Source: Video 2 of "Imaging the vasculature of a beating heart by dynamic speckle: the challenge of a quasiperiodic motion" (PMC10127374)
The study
The authors adapt laser speckle orthogonal contrast imaging to isolated pig hearts, perfused outside the body with warm oxygenated blood (34°C) and paced at 80 beats per minute. The aim is contrast-agent-free imaging of donor hearts before transplantation.

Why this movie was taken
It shows one reference cardiac cycle of a healthy, untreated heart, rebuilt offline. A 785 nm laser lights the surface and a camera records light polarised orthogonally to it (102 frames per second, 2 ms integration). Each frame is a temporal speckle contrast computed from images taken at similar heart positions in different beats. Grey level is the inverse squared contrast: brighter means more activity of moving scatterers, mainly red blood cells. Single panel; frames represent about 10 ms steps, 0.75 s per cycle. No scale bar or clock; no structures are labelled.

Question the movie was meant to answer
What can be seen of the heart's surface vasculature with this processing, and how does the image behave during a beat?

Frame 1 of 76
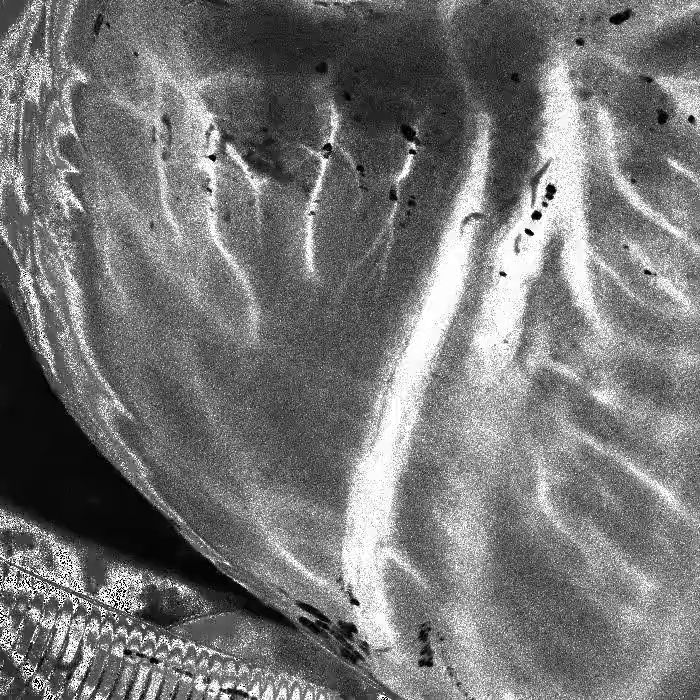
The isolated pig heart is kept alive by warm oxygenated blood delivered to its coronary arteries. Those arteries run over the epicardium and send branches into the muscle, and veins return the blood over the same surface. In beating hearts generally, contraction squeezes the intramural vessels, impeding arterial inflow and pushing blood into the veins, and relaxation lets inflow recover. Moving red cells scramble the laser speckle, so brightness reports scatterer activity rather than volume flow. Muscle displacement does the same, which is why images from matching positions in different beats are combined. The experiment asks whether perfused vessels stay readable through a whole contraction.

Here the surface circulation is clearly perfused. One broad trunk runs almost unbroken toward the lower margin of the heart, and a neighbouring trunk forks, with one limb fading into diffuse signal, probably where it dives beneath muscle or fat. They may be the interventricular artery and its companion vein, but brightness alone cannot distinguish them. Finer branches cross both flanks, while the intervening myocardium is much less active. Those sharp branches against darker muscle suggest little residual motion, perhaps a quiet phase, though one frame cannot fix the phase. The streaked outer edge probably reflects imperfect position matching rather than flow.

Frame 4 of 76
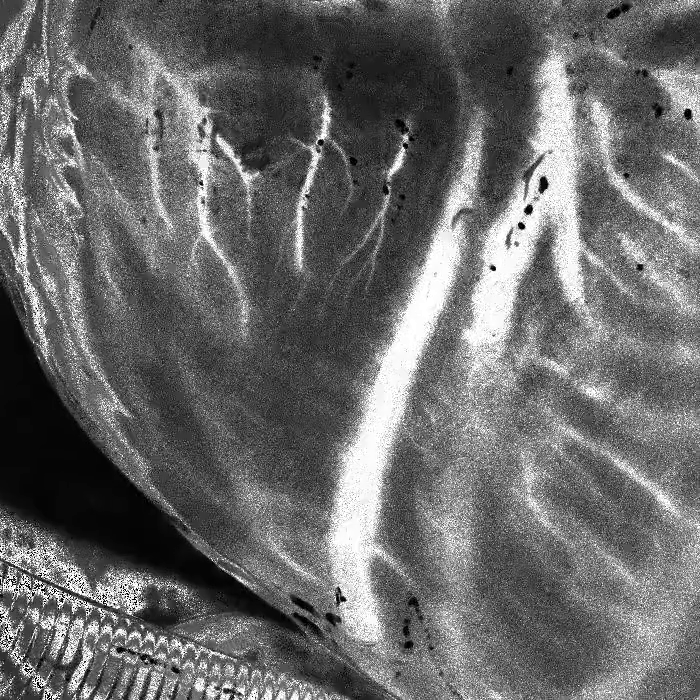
The heart wall is moving, and flow in its surface vessels remains readable. Over about 30 ms, the distal trunk and nearby wall shift toward the left flank of the heart and slightly toward its base, while the right flank moves less. This unequal shift suggests wall deformation or twist rather than simple whole-heart sway. It could be early contraction or late filling; 30 ms cannot settle which.

The large trunks stay strongly active, with no visible interruption. Between the left-flank branches the myocardium darkens, and their fine terminal twigs stand out, splitting into several hair-thin limbs. These vessels were probably perfused all along and are now less masked by wall motion, because images match better at this position. Reduced microvascular flow in the muscle could also darken it, but would not by itself sharpen the twigs.

My earlier suggestion of a quiet phase is weakened: matched-position images can be sharp while the wall moves.

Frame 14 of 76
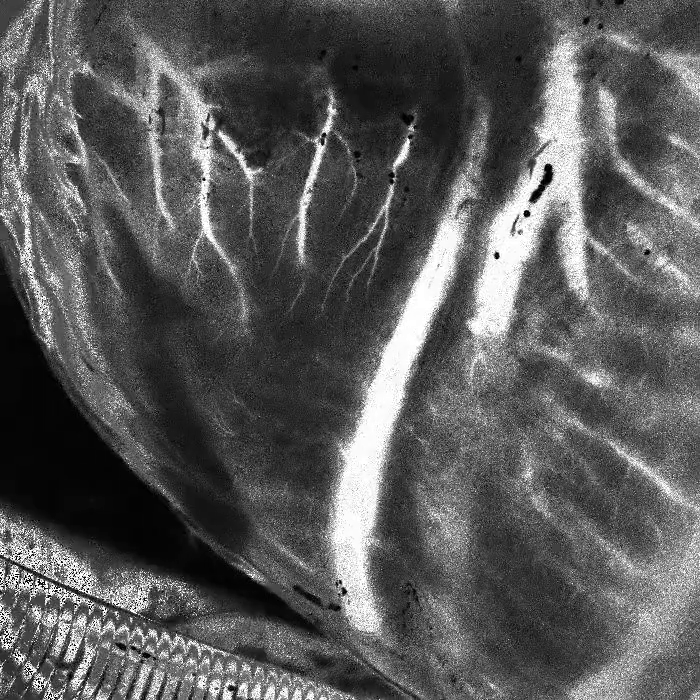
The heart wall has entered a slower part of the beat. Over about 100 ms its speed falls to roughly a quarter, while the basal and right-flank vessels creep further toward the base and the left-flank branches barely move. Its slight sideways drift turns from the left flank to the right about halfway through, so only that part of the earlier shift reverses. As the wall steadies, the myocardium darkens progressively, most strongly in a band along the lower left flank, and fine twigs stand out from it, including a thin one beyond the blunt end of the forked trunk. Less residual motion explains both changes most simply. Squeezed intramural vessels could also lower the muscle signal, so this does not yet separate late diastole from early contraction.

The large trunks remain strongly active. The proximal part of the long trunk dims and looks narrower while its distal part stays bright, so an interruption of flow is unlikely. Less motion of overlying tissue, or a modest slowing of its blood, could account for this. The distal trunk is near the top of the grey scale, where a similar slowing could go unseen.

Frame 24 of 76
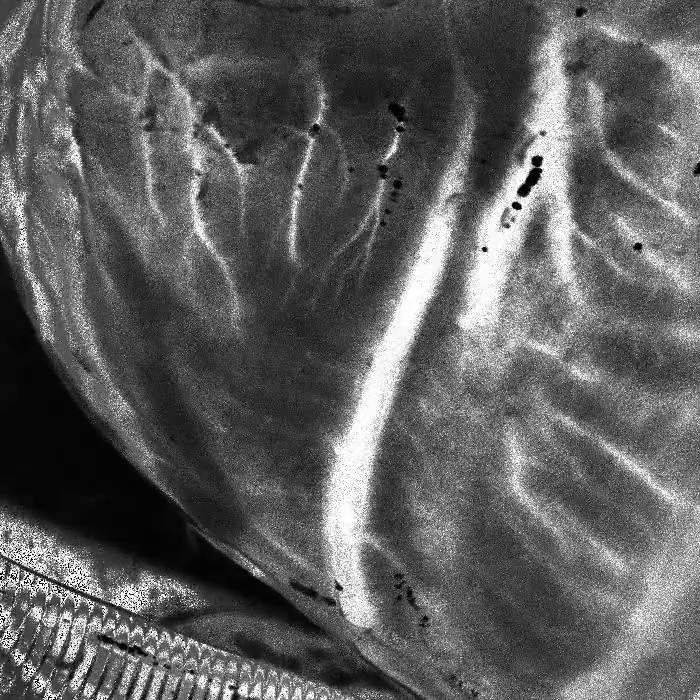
The heart wall leaves its quiet stretch and starts moving again. Its vessels hold nearly still for about the first 50 ms, then drift toward the left flank and slightly toward the base, fastest around 0.2 s and a little slower by the end. The distal trunk near the lower margin moves about two-thirds as far as the more basal vessels, so the wall is probably deforming or rotating as well as shifting. A pause followed by renewed motion fits diastasis giving way to atrial filling or early contraction. In human hearts atrial contraction draws the mitral ring toward the atria at this point (PMC4802040), which would suit the baseward part, but without an ECG or pressure trace this is a guess.

As motion resumes, the myocardium brightens slightly and the left-flank twigs dim and blur, while diffuse signal swallows the thin twig beyond the forked trunk. Residual displacement or poorer position matching explains this best. Slower arterial flow is unlikely, because the study's other movie of this heart, processed differently, shows the larger of these twigs equally active throughout. One hooked right-flank branch grows clearer, so matching must differ locally. Both trunks stay strongly active.

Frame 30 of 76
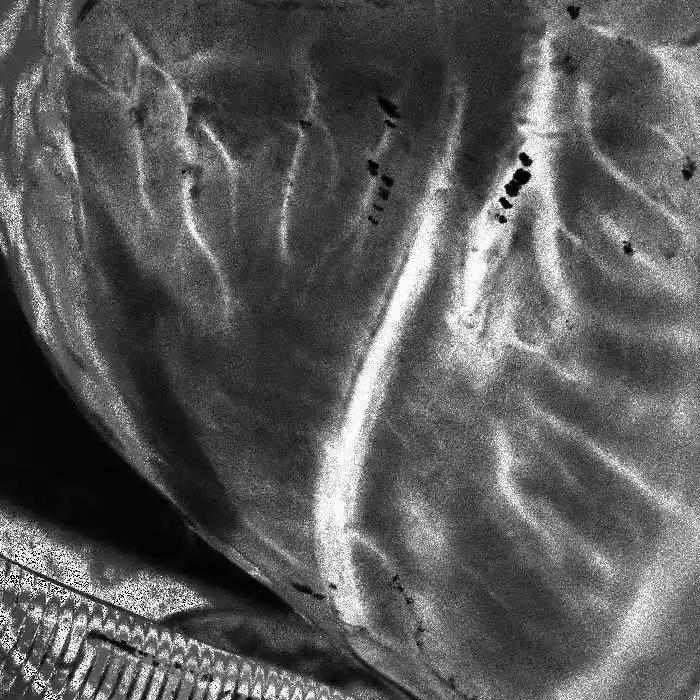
The wall keeps drifting and the large surface vessels look less active, but their flow probably has not fallen. Over 60 ms the long trunk shrinks to a narrow bright core with dimmer margins, its distal end fades, and the blunt limb of the forked trunk turns patchy. The left-flank twigs dim as well, the finest forks almost vanishing. The study's other movie of this heart, processed differently, keeps both trunks broad and the main left-flank twigs bright through the same moment. Poorer position matching, which would spoil vessel edges and narrow vessels first, therefore explains the loss better than contraction impeding coronary flow.

The vessels drift toward the left flank with almost no movement along the base-to-apex direction. No shortening is visible yet, so the onset of contraction is not marked here; late atrial filling or a change of shape at the start of contraction would both fit. The muscle around the twigs hardly changes, so brighter muscle is not masking them. Right-flank branches remain readable, so the loss is regional.

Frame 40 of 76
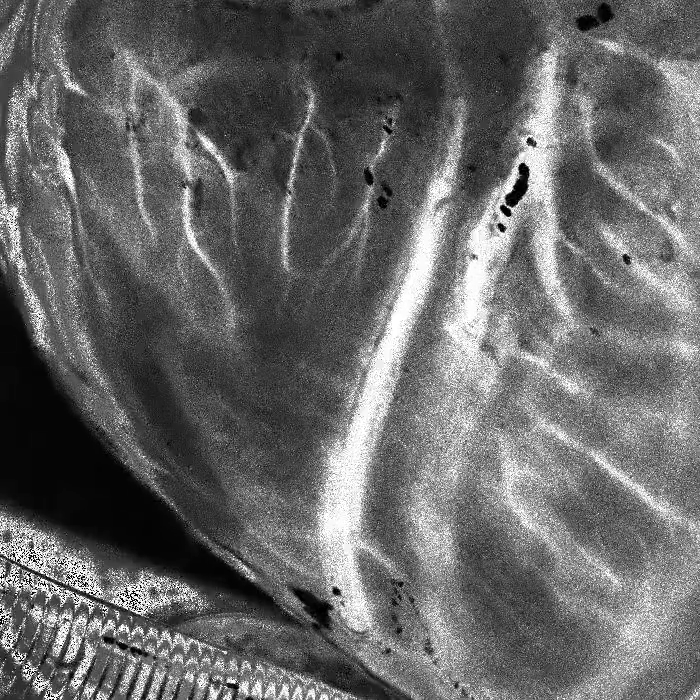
The vessels become readable again as the wall reverses direction, probably because positions match better near the turning point rather than because flow recovers. Within about 50 ms both trunks regain broad, bright profiles, and the left-flank twigs sharpen, including a forked branch that had nearly vanished. The study's other movie of this heart shows neither the loss nor the recovery in the long trunk. That argues against contraction-impeded flow as the cause, as does timing: in beating hearts at this rate systole lasts roughly 300 ms, longer than this dip. The vessels then drift back toward the lower margin at a rising pace, basal ones further than the distal trunk. This is the first motion that resembles the base-to-apex shortening of contraction, though tilt could mimic it.

In the last 40 ms or so a diffuse active band develops beyond the blunt limb of the forked trunk, running toward the lower margin beside the long trunk. It appears in the other movie too, so it is not a matching fault. The band could be the limb's continuation under muscle or fat, which would fit my earlier idea that it dives. Its blurred edges and the brightening of nearby muscle as the wall speeds up also suit local wall motion, so renewed deep flow is unproven.

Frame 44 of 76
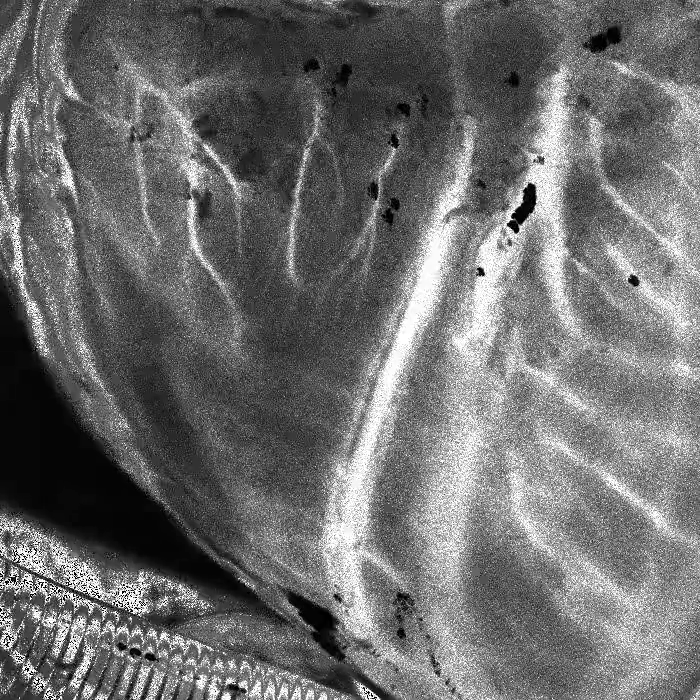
The wall keeps sliding back toward the lower margin at an increasing pace, and it deforms as it goes. Over about 40 ms the fork and right-flank vessels move about twice as far as the distal trunk, so the base approaches the lower margin. Base-to-apex shortening in contraction would do this, but so would the heart tilting out of the image plane.

The long trunk's recovery does not last. Its distal half shrinks again to a bright core with greyer, streaked margins, partly doubled along the left side, and the blunt limb loses some brightness. The study's other movie of this heart keeps the long trunk broad and fully bright, so imperfect position matching explains this second dip better than slower flow.

The diffuse band beyond the blunt limb strengthens, runs almost continuously from it and moves with the wall, and it does so in the other movie as well. That modestly supports a covered continuation of the vessel, but right-flank muscle brightens too, so added motion remains possible. Left-flank twigs stay readable.

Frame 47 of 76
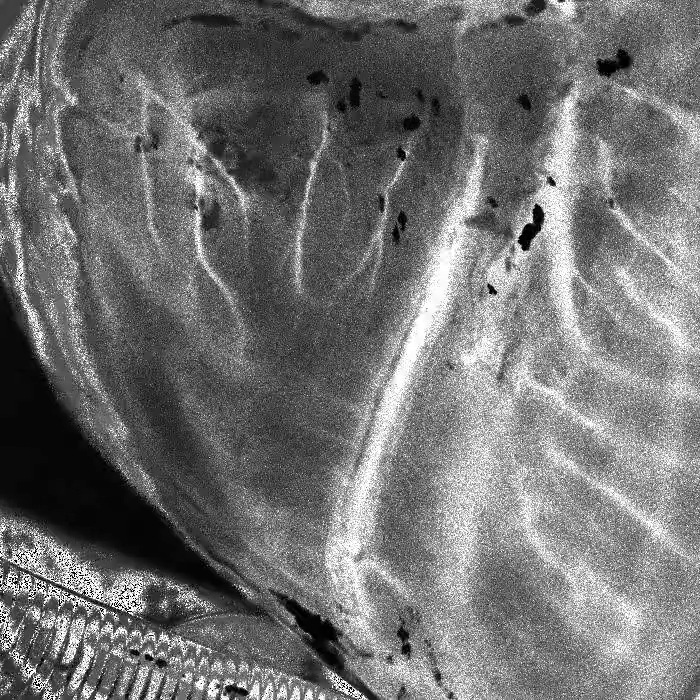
The wall's slide toward the lower margin gathers speed, so the deformation has not yet reached a turning point. Over about 30 ms the basal trunks and right-flank vessels move one and a half to two times as far as the distal trunk. This could still be base-to-apex shortening or tilt.

The forked trunk's two limbs look different in this movie. The blunt limb breaks into patchy, streaked activity, while its sibling stays bright and continuous. A general fall in inflow through their shared stem should dim both, so the cause is local. The study's other movie of this heart shows the blunt limb nearly as active as before, though less distinct from brightening muscle, so poorer position matching is the likely reason rather than slower or squeezed blood.

The diffuse band stays active along its length, but the muscle beside it brightens as the wall speeds up, so it stands out less. A covered vessel therefore remains possible but unproven. The long trunk's distal end greys further, again without a counterpart in the other movie, and the left-flank twigs remain sharp.

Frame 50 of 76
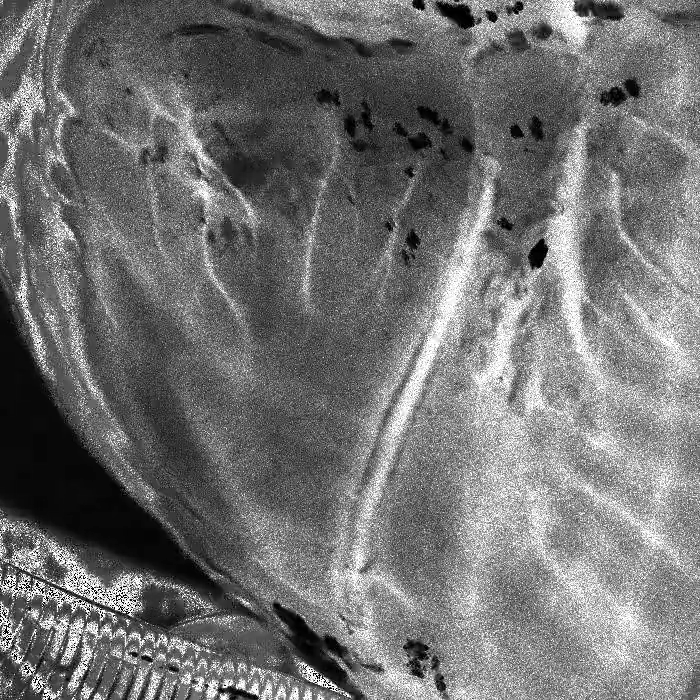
The wall is still sliding toward the lower margin without slowing, and its vessels are now becoming harder to read on both flanks. Over about 30 ms the forked trunk and basal right-flank vessels move roughly twice as far as the distal long trunk, so the deformation continues, with shortening and tilt still unresolved.

The long trunk loses its brightest core and narrows along most of its length, with a dark line along its left edge. The blunt limb breaks into separate streaks, while its sibling stays bright near the fork but fades distally. Left-flank twigs dim, one fork losing a limb, and right-flank muscle brightens until the diffuse band and nearby branches partly merge into it. Increasing displacement between the matched beats best explains the streaks and doubled edges, because the study's other movie of this heart still shows the long trunk broad and bright. The brighter muscle appears in both and goes with the faster wall, as motion adds speckle activity. My description of the loss as regional no longer holds, since the left-flank twigs now fade too. No fall in trunk flow is established yet.

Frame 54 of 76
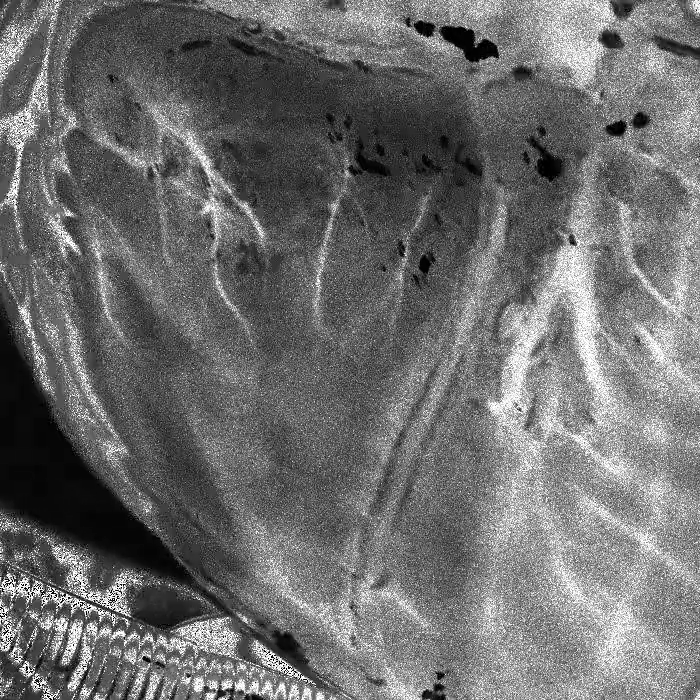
The long trunk now loses activity while the forked trunk keeps it, the best sign so far of a real change in blood speed. Over about 40 ms the long trunk fades along its whole length, until it is little brighter than muscle and edged by inactive dark lines. The study's other movie of this heart shows the same fade beginning, more shallowly, so imperfect matching exaggerates it here but does not create it. Slower wall motion cannot explain it either, because the trunk was bright when the wall was almost still at 0.13 s. Slower red cells in the long trunk are therefore likely.

The blunt limb clears from streaks into a continuous bright branch and several left-flank twigs sharpen. The limb is steady in the other movie, so better matching explains this rather than a rise in flow. In open-chest dogs, flow in the anterior descending artery pauses in mid to late systole, while flow in the companion vein starts in mid systole and lasts through most of diastole (PMC3692435). If this slide is contraction, the long trunk would be the artery and the forked trunk the vein, but there is no phase marker. The stem above the fork also dims, perhaps because tissue covers it.

The wall still slides toward the lower margin, basal vessels furthest, but the fork is slowing.

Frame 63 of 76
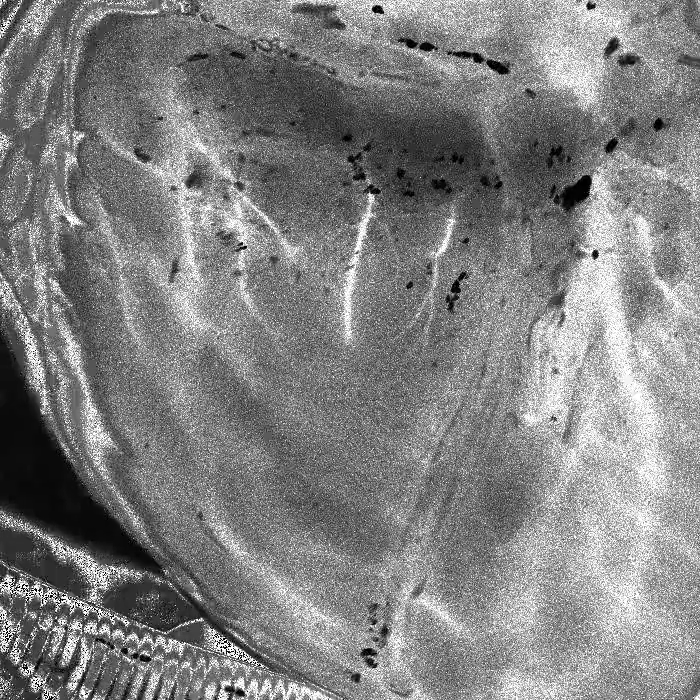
The wall reaches its turning point, and its slide toward the lower margin gives way to a sideways swing. The fork slows to a halt along the base-to-apex direction at about 0.59 s. It then edges back toward the base while moving faster toward the right flank, and the distal trunk moves furthest sideways. End of contraction followed by recoil is a plausible reading, though still unproven.

The long trunk's activity reaches its lowest point at about 0.57–0.59 s, close to that turn, and almost disappears into the muscle, while the forked trunk remains active. The study's other movie of this heart shows the same near-loss at the same time. A pause in red-cell motion near the end of contraction would fit, since flow in the anterior descending artery of open-chest dogs pauses in mid to late systole (PMC3692435). A small branch near the long trunk's distal end stays active, however, so arrest of all flow there is unlikely.

The muscle first darkens beside the long trunk as the wall slows, then brightens in the last 20–30 ms as it speeds up; the blunt limb spreads into streaks and the right-flank branches merge. Two left-flank twigs brighten sharply while more basal ones blur. The larger twig jumps within about 10 ms, a step missing from the other movie, so better local matching explains it more simply than faster red cells.

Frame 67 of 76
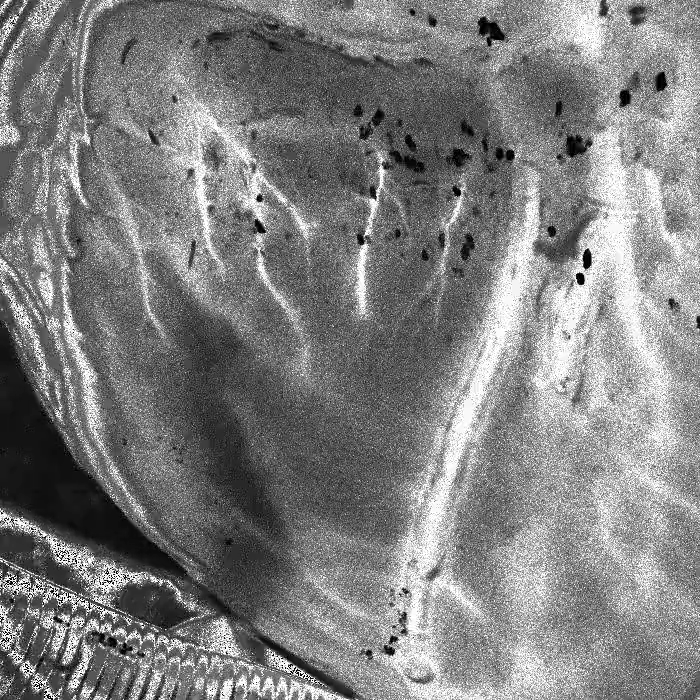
Blood flow in the long trunk appears to recover as the wall recoils. Over about 40 ms the trunk brightens from a faint trace to a broad, nearly continuous vessel, its distal half slightly before its most basal end. The study's other movie of this heart shows the same recovery. The wall moves back toward the base and right flank, basal vessels again furthest, so it re-lengthens or tilts back.

In human coronary arteries the re-expansion of compressed intramural vessels at the start of relaxation draws blood in (PMC5621714). The recovery fits that, making the long trunk more likely an artery and this probably early diastole. The slide lasted about 250 ms, plausible for most of systole at this rate. The distal lead need not show blood direction, since tissue may cover the basal end.

Added wall motion is a poor explanation, because lower left-flank muscle darkens while the left-flank twigs sharpen. Better position matching probably contributes to the clean edges. The forked trunk stays bright, its blunt limb streaked. That does not count against its being a vein, since in open-chest dogs venous flow continues through most of diastole (PMC3692435), but its identity stays open.

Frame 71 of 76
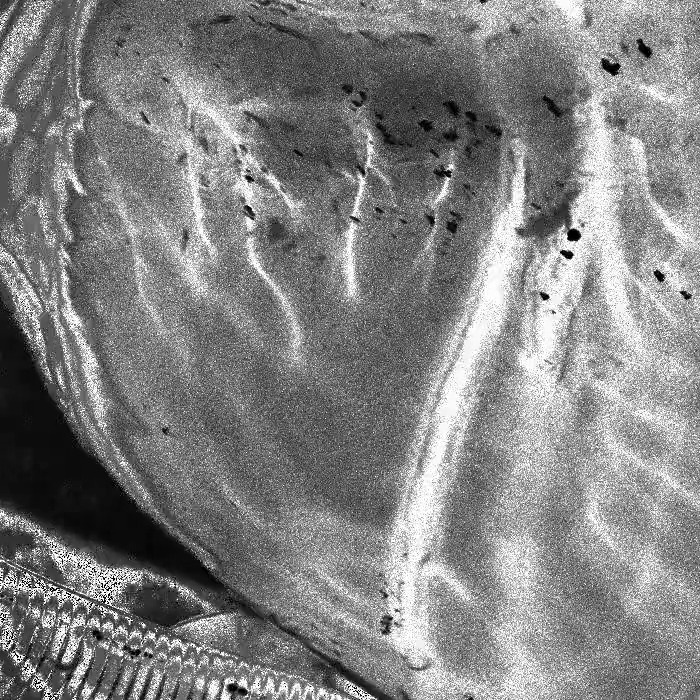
The long trunk finishes refilling while the wall's recoil toward the base slows. Over about 40 ms the trunk becomes broad and nearly uniform up to its basal end, the remaining rise lying mainly in its distal part, and the forked trunk stays active. Early-diastolic coronary inflow would suit the long trunk if it is an artery. Two active trunks at once would then fit an artery filling beside a vein that, as in open-chest dogs, drains through most of diastole (PMC3692435), though this movie does not identify either.

The basal vessels decelerate, then veer toward the left flank, reversing the earlier sideways swing. The distal trunk moves about half as far over the whole interval, so the wall is still deforming or untwisting.

The dark band of lower left-flank muscle brightens until it almost vanishes, and the outermost left-flank twigs blur, while right-flank branches sharpen. Uneven residual motion or position matching probably explains this regional contrast; muscle reperfusion could contribute but would not blur twigs. My earlier argument from darkening muscle therefore does not extend to this later filling, which motion may exaggerate.

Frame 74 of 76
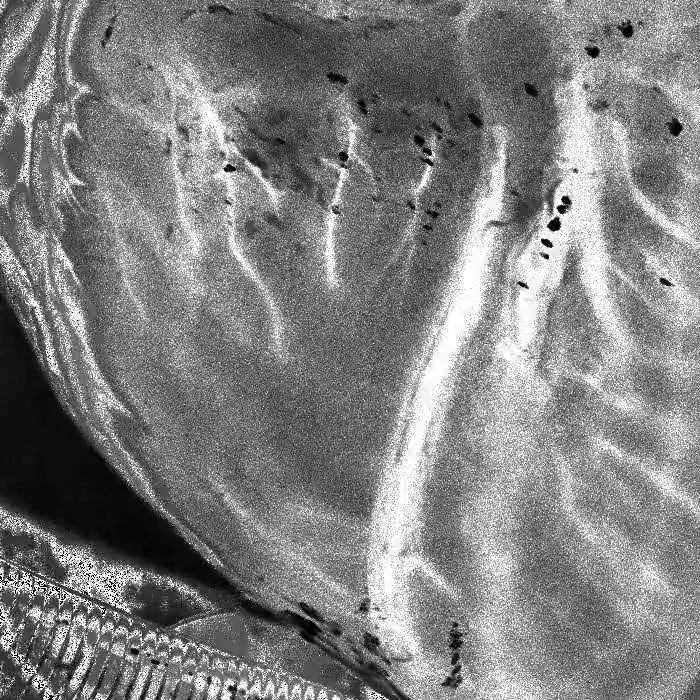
Both large trunks carry strongly active blood together as the recoil gives way to a nearly whole-heart shift. Over about 30 ms the trunks, the left-flank twigs and the distal end move almost equally toward the left flank and slightly toward the base. This looks more like the heart swinging back on its supports, with less deformation than during the recoil.

The long trunk stays broad and bright. The blunt limb consolidates from streaks into a solid branch, and right-flank branches sharpen while the outermost left-flank twigs stay faint. Better position matching explains the sharper edges most simply. Sustained coronary inflow in early diastole would suit the long trunk, but both trunks are near the top of the grey scale, so changes in speed could be hidden.

This drift matches the direction seen at the start, as a repeating cycle should. My frame 4 suggestion of early contraction or late filling now looks less likely than the tail of relaxation, with frame 14 as diastasis.

